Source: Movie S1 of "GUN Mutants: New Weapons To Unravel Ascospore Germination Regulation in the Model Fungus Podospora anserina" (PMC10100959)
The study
The authors look for genes controlling the germination of ascospores (sexual spores) in the filamentous fungus Podospora anserina. Wild-type ascospores are melanized (dark) and dormant, and need a stimulus, in the laboratory a medium with ammonium acetate and Bacto peptone. The authors used UV mutagenesis to isolate mutants with altered germination control and compared their spores with the wild type.

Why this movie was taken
It is part of the basic description of the process, and the text cites it for wild-type germination. It has no full caption, so the genotype (probably wild type) and medium (probably liquid germination medium) are not certain. Single panel, transmitted light in grey levels, no fluorescent marker visible. One dark ascospore is in view; the paper describes a clear, elongated primary appendage at the posterior end of the spore, opposite its apex. Printed clock from 0 to 70 min, 36 frames, so about 2 min apart if evenly spaced. Scale bar 10 µm.

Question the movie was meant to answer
What changes, if any, does the ascospore undergo over this period, where on the spore, and when?

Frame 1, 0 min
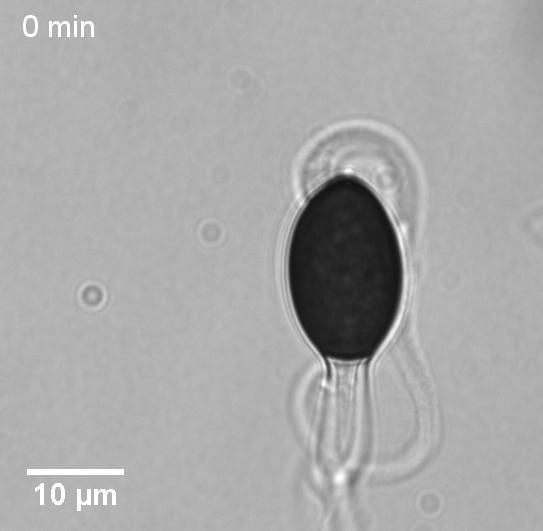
The system is a single *Podospora anserina* ascospore, a dormant cell whose melanized wall absorbs enough light to hide the nuclei and cytoplasm. The wall narrows to the apex, where earlier work places the germ pore, a thin spot in the armour. At the truncated posterior end the spore carries its primary appendage, a clear, empty-looking tube that is not where growth is expected.

Dormancy lets the spore wait for suitable conditions. In other work, ammonium acetate and peptone break it, and exit through the pore needs the NADPH oxidase Nox2 and the tetraspanin Pls1, while spores lacking melanin germinate without a stimulus. The movie asks whether and when this spore opens its wall and begins polarized growth.

At 0 min the dark body is intact, about 19 by 12 µm, with a smooth outline and no visible breach. That is small for this species, so it may be a uninucleate spore, though nuclei cannot be seen. A clear, faintly textured cap already sits over the apex. It seems continuous with a strand running down the flank and looping beside the primary appendage, so it is probably gelatinous secondary appendage. A single frame cannot exclude cytoplasm that has already emerged; growth from the apex would distinguish them.

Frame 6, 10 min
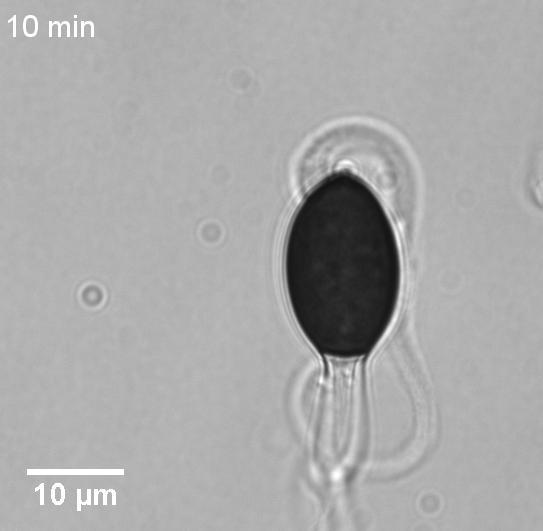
The spore is probably starting to germinate. A small, refractile bump, about 2 µm wide and 1 µm high, now protrudes from the apex where the germ pore is expected. The apex held only a bright point for most of the interval. That point sharpens at about 8 min, and a rounded dome is distinct at 10 min, so the change is local and quick. The dark body keeps its size and outline, which argues against general swelling of the wall and for a breach confined to the pore.

Underneath, the cell is probably pushing a thin new wall and membrane out through the pore under turgor, the step that needs Nox2 and Pls1 in other work. A slight focus shift could also brighten the tip, so continued enlargement is needed to confirm it.

The clear cap has not grown and the bump rises inside it, which supports reading the cap as gelatinous appendage rather than emerged cytoplasm. The primary appendage is unchanged.

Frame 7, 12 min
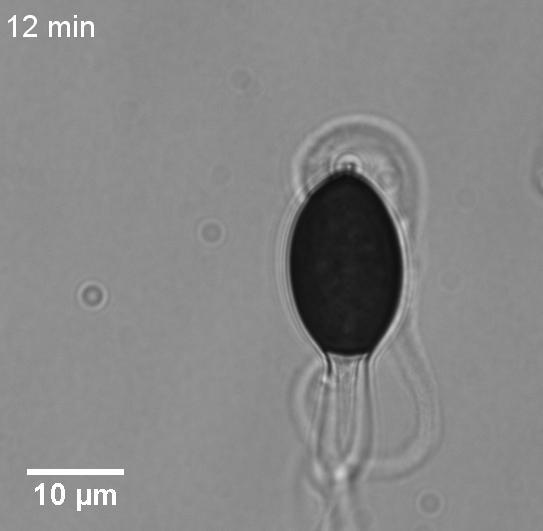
The spore is now germinating: the bump at the germ pore has become a rounded bleb. Its bright refractile halo is about 3 µm wide and 2 µm high, against roughly 2 by 1 µm two minutes ago, but the dark-edged body inside the halo is only about 1–1.5 µm across. This small, sharp-edged core with a bright centre is what a new flexible wall enclosing cytoplasm should look like as it comes through the pore, though the light bent by so small an object could account for some of the detail. Nearby particles keep the same focus, so the earlier worry about a focus shift weakens.

The bleb widens as well as lengthens, so the cell is probably inflating fairly evenly under turgor rather than extending a hypha from a narrow tip. That fits the rounded germination vesicle described for this species. The melanized body keeps its size, so its wall stays rigid and expansion is confined to the pore. The gelatinous cap and primary appendage have not grown.

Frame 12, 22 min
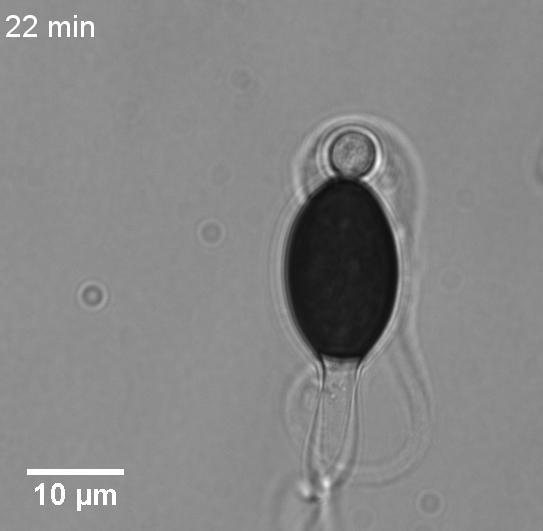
The cell is inflating a spherical germination vesicle through the pore. From roughly 1.5–2 µm across at 14 min, its sharp dark edge reaches about 3 µm at 18 min and nearly 5 µm now. Diameter rises fairly steadily, which for a sphere means volume is added faster and faster. Water uptake alone would stretch the envelope, so the cell is probably also delivering membrane and wall material over the whole surface; no single tip has been chosen yet.

Fine grains now fill the vesicle, as expected of cytoplasm moving out through the narrow neck. The melanized body keeps its size: the vesicle is only about 4% of its volume, so any loss would be undetectable. The cap's outline hardly moves as the vesicle fills it, further supporting a soft gel. Between 20 and 22 min the primary appendage loses its inner lines and shows specks, perhaps because the spore shifted or rolled; it has not germinated there.

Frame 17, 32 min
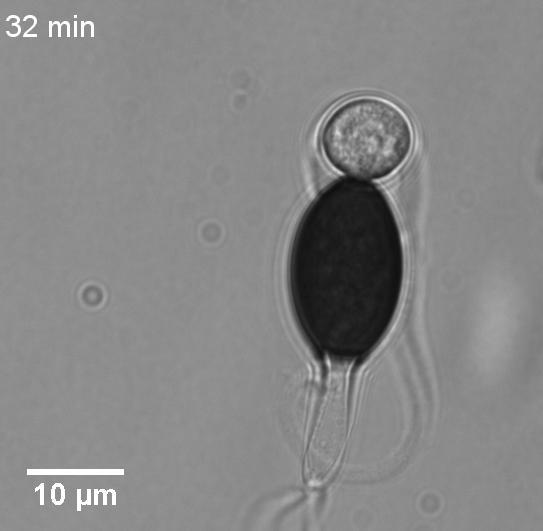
The cell keeps inflating its germination vesicle through the pore. Vesicle diameter rises almost linearly, from about 4.7 to nearly 9 µm at roughly 0.4 µm per minute, so volume increases about sixfold. Its surface more than triples, far more than stretching alone is likely to allow, so the cell is probably still inserting membrane and wall all around.

The vesicle now equals about a quarter of the dark body's volume, yet the body's outline stays within 2–3% of its first size, about 19 by 11.5 µm. Simple emptying of a collapsing spore should now be visible, so the germinating cell has probably gained volume overall by taking up water, although flattening along the viewing axis cannot be excluded.

The vesicle is packed with coarse, patchy grains, probably organelles and perhaps small vacuoles, but their coarseness goes up and down between frames, so no steady build-up is shown. Its slightly wider-than-long shape at the end is not yet a hyphal tip. By about 26 min the vesicle has filled the front of the gelatinous cap, which remains as a skirt from the vesicle's shoulders to the spore. Over the top the cap may be stretched very thin or pierced; the diffraction rings there hide which. Either way, a soft gel yields to the growing cell.

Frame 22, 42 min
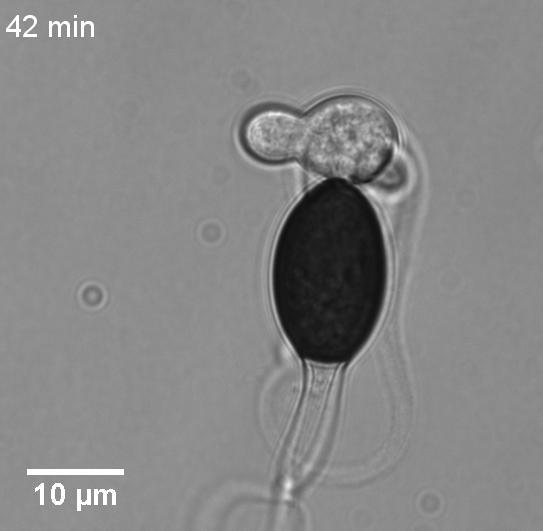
The cell has switched from inflating all around to polarized growth, and its germination vesicle is now sending out a germ tube. One flank becomes slightly pointed at 34 min, so the widening at 32 min may have been its first sign. A small bump stands there at 36 min, then lengthens by roughly 0.7 µm per minute to about 6 µm. Vesicle diameter meanwhile increases only from about 9 to 10 µm. The cell is therefore probably redirecting wall- and membrane-bearing vesicles to this site, as Cdc42-type GTPases and actin do in other fungi. The tube is still broad and rounded, but grains already fill it.

A second outgrowth probably starts almost as early, on the far side of the vesicle near the neck. A dark patch lies over the vesicle there from 36 min, is a sharp round disc about 4 µm across at 38 min, and projects beyond the edge, out of focus, by 42 min. The simplest reading is a tube that first points along the viewing axis and is then brought into profile as it grows and the spore rolls slightly. Projection argues against an internal vacuole. The two polarity sites would then arise within a few minutes of each other, rather than the second waiting for the first to mature. The melanized body keeps its size.

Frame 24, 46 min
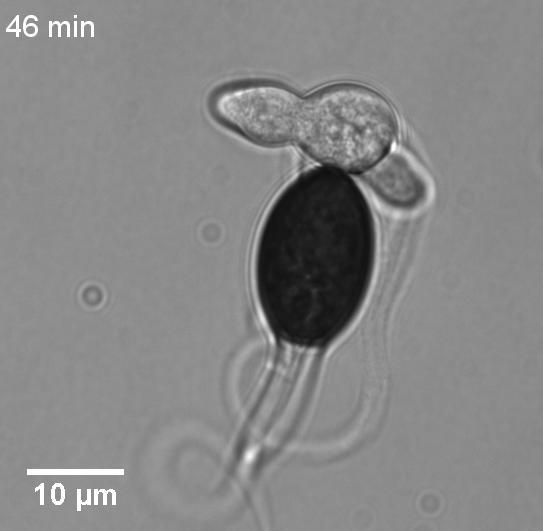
The cell is now growing at two poles, and its first germ tube is focusing growth at the tip. That tube lengthens from about 6 to nearly 10 µm, around 0.8 µm per minute. Its rounded end becomes slightly pointed at 44 min and clearly tapered at 46 min, while the base stays broad. The cell is therefore probably concentrating wall-building vesicles onto a smaller apical patch, as in a maturing hyphal tip, although no Spitzenkörper can be resolved.

The outgrowth near the neck is now clearly a second germ tube: a blunt, grainy cylinder about 4 µm wide, projecting some 6 µm against about 3 µm at 42 min. The spore keeps turning, so some of this gain may be a foreshortened tube coming into view. The vesicle stays near 10 µm, so isotropic swelling has practically stopped.

The melanized body keeps its size, but faint lighter streaks appear posteriorly, perhaps from cytoplasm thinning or vacuoles forming; the turning could also expose them.

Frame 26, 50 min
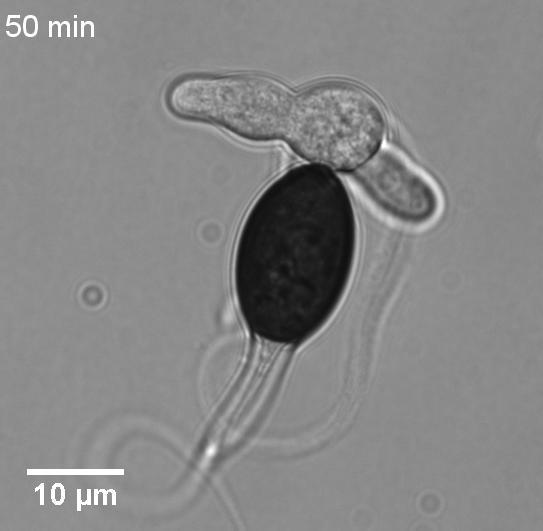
The cell is now building two true germ tubes, adding wall mainly at their tips. The first lengthens from about 10 to 13 µm, at 0.8–0.9 µm per minute, about as fast as before. Its broad base stays near 6.5 µm wide, while the new end forms a narrower, round-tipped tube of about 4.5 µm. The taper at 46 min was therefore the transition to a hypha-like width, probably as secretion became confined to a smaller apical patch.

The second tube extends from about 6 to 8.5 µm at nearly constant width, so it is truly growing, although tilt makes its rate uncertain. A small ring in its base may be a vacuole. Both tips advance together, with no sign yet of one suppressing the other.

The vesicle no longer swells. Assuming round sections, the emerged parts now equal roughly two thirds of the unchanged dark body's volume, strengthening the case for net water uptake, probably with vacuoles replacing exported cytoplasm. Inside the dark body the individual streaks of 46 min change, but the mottling does not go away: it stays about twice as strong as in the dormant spore, with a differently arranged pattern at 48 and 50 min. The cytoplasm there is probably loosening and moving, although the spore is still turning and this alone could expose other parts of it.

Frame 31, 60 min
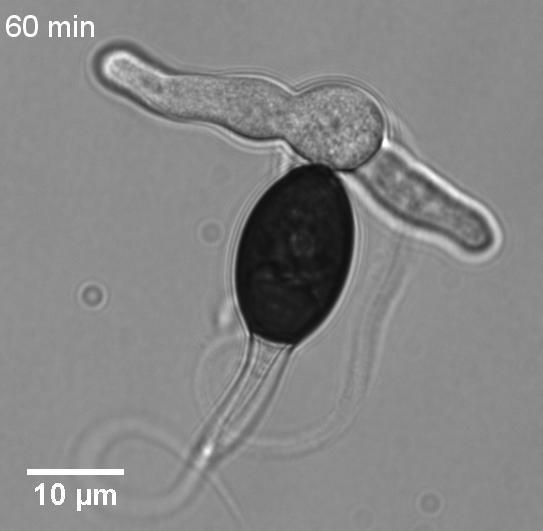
The cell is now settled into hyphal growth at two opposite poles. The first germ tube advances steadily by about 0.8 µm per minute, from 13 to roughly 21 µm, and bends slightly as it extends. The second grows from about 8.5 to 15 µm, near 0.7 µm per minute. The spore hardly turns now, so this gain is mostly true growth.

From about 54–56 min the second tube's blunt end narrows while its base stays broad. It thus repeats, about 10 min later, the first tube's transition, probably as secretion becomes confined to a smaller apical patch. The opposite focus of the two tips suggests they tilt to opposite sides of the focal plane, so true lengths are somewhat greater.

The emerged parts now nearly match the unchanged dark body's volume, so water uptake is probably substantial. Inside the body the mottling rearranges from frame to frame although the spore lies still, so the contents themselves are moving. From about 52–54 min a transverse boundary, with dark and pale lines, sets off the posterior third, and the region behind it looks smoother than the rest. A large vacuole filling the rear while cytoplasm moves forward would fit; a new cross-wall is the main alternative. A pale ring seen farther forward at 60 min may be a smaller vacuole.

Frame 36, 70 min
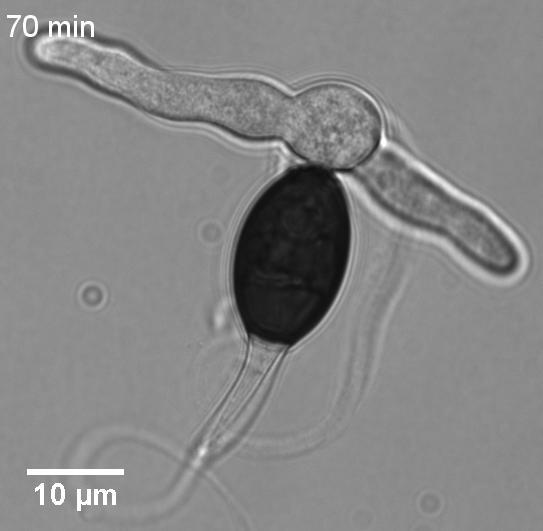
The cell keeps extending at both poles, but now unequally, so the first germ tube may be becoming dominant. It grows from about 21 to 28 µm, at 0.7 µm per minute, only slightly slower than before. The second advances steadily from about 15 to 19 µm, near 0.4 µm per minute against 0.7. The tips may be competing for vesicles and cytoplasm, although steeper tilt of the second tube would also shorten its apparent gain.

The vesicle and both broad tube bases keep their size while narrower distal tubes lengthen, so wall expansion remains apical. Small rings, perhaps vacuoles, are still visible near the second tube's base. The posterior boundary inside the spore stays about two thirds of the way back from the apex but changes slope and sharpness, which favours a vacuole boundary over a fixed wall mark without excluding a forming cross-wall. By 70 min the region behind it is nearly featureless, as a large vacuole would be. The ring of 60 min is not followed through the interval; a similar one lies nearer the apex at 70 min. No septum or branch is visible in the tubes.

Overall, the spore opened only at its apical pore around 8–10 min, swelled evenly, then polarized at 34–36 min. The dark wall kept its size throughout, and the primary appendage never germinated.

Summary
A *Podospora* ascospore is a dormant cell in a rigid, melanized wall, from which growth leaves through one weak spot, the apical germ pore. This spore shows no clear breach until about 8–10 min, when a small bump rises at the apex. From 12 to about 32 min the cell inflates it into a rounded germination vesicle, from just over 1 to nearly 9 µm across, probably driven by turgor with new membrane and wall added all around. At 34–36 min growth becomes polarized: one flank points, then extends a germ tube, while swelling slows and stops near 10 µm. A second tube probably begins at 36–38 min, almost as early, and is clear in profile by 44–46 min on the far side of the vesicle. Each tube starts broad and then narrows, the first at about 44–50 min and the second from 54–56 min, probably as secretion focuses on a smaller apical patch. By 70 min the tubes measure about 28 and 19 µm. The dark body stays about 19 by 12 µm throughout, but its contents become visibly mottled from about 36–46 min and keep rearranging.

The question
The spore germinates, only at the apex opposite the primary appendage, in three steps: pore exit at 8–10 min, isotropic swelling until about 32 min, and polarized growth from 34–36 min. The movie answers what, where and when clearly for this spore. The 0 and 12 min frames bracket emergence; 42 min shows the vesicle with its first tube and the emerging second; 50 and 70 min show tip growth at two poles. The primary appendage never germinates. The answer is partial for regulation: time since induction is unknown, genotype and medium are uncertain, and one spore shows neither variability nor the roles of Nox2 or Pls1.

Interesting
1. The vesicle makes two roughly opposite tubes that probably start within a few minutes of each other, yet from about 60 min the second slows to about 0.4 µm per minute while the first holds 0.7. Two sites may be chosen far apart at nearly the same time, with the tips later competing for vesicles. Two poles are certain; the second's exact start is uncertain because it first points along the viewing axis, and competition is a guess, since tilt shortens its apparent length. Test with 3D imaging of polarity markers, and laser ablation of one tip.

2. By 60–70 min the emerged cell roughly equals the dark body's volume, yet that body does not visibly shrink. Its interior becomes about twice as mottled as in the dormant spore, changes from frame to frame while the spore lies still, and from about 52–54 min shows a boundary in front of a smoother posterior third. Water uptake with a vacuole replacing exported cytoplasm would fit. Moving contents are clear and volume gain is likely; the vacuole is uncertain, and a cross-wall is possible. Test with vacuolar and wall markers in unpigmented spores and osmotic shifts, though their dormancy differs.

3. Both tubes narrow about 10 min or more after emerging, suggesting polarity is established first and focused later. The shape change is clear, the mechanism probable. Test by tagging exocyst, formin or Spitzenkörper proteins.

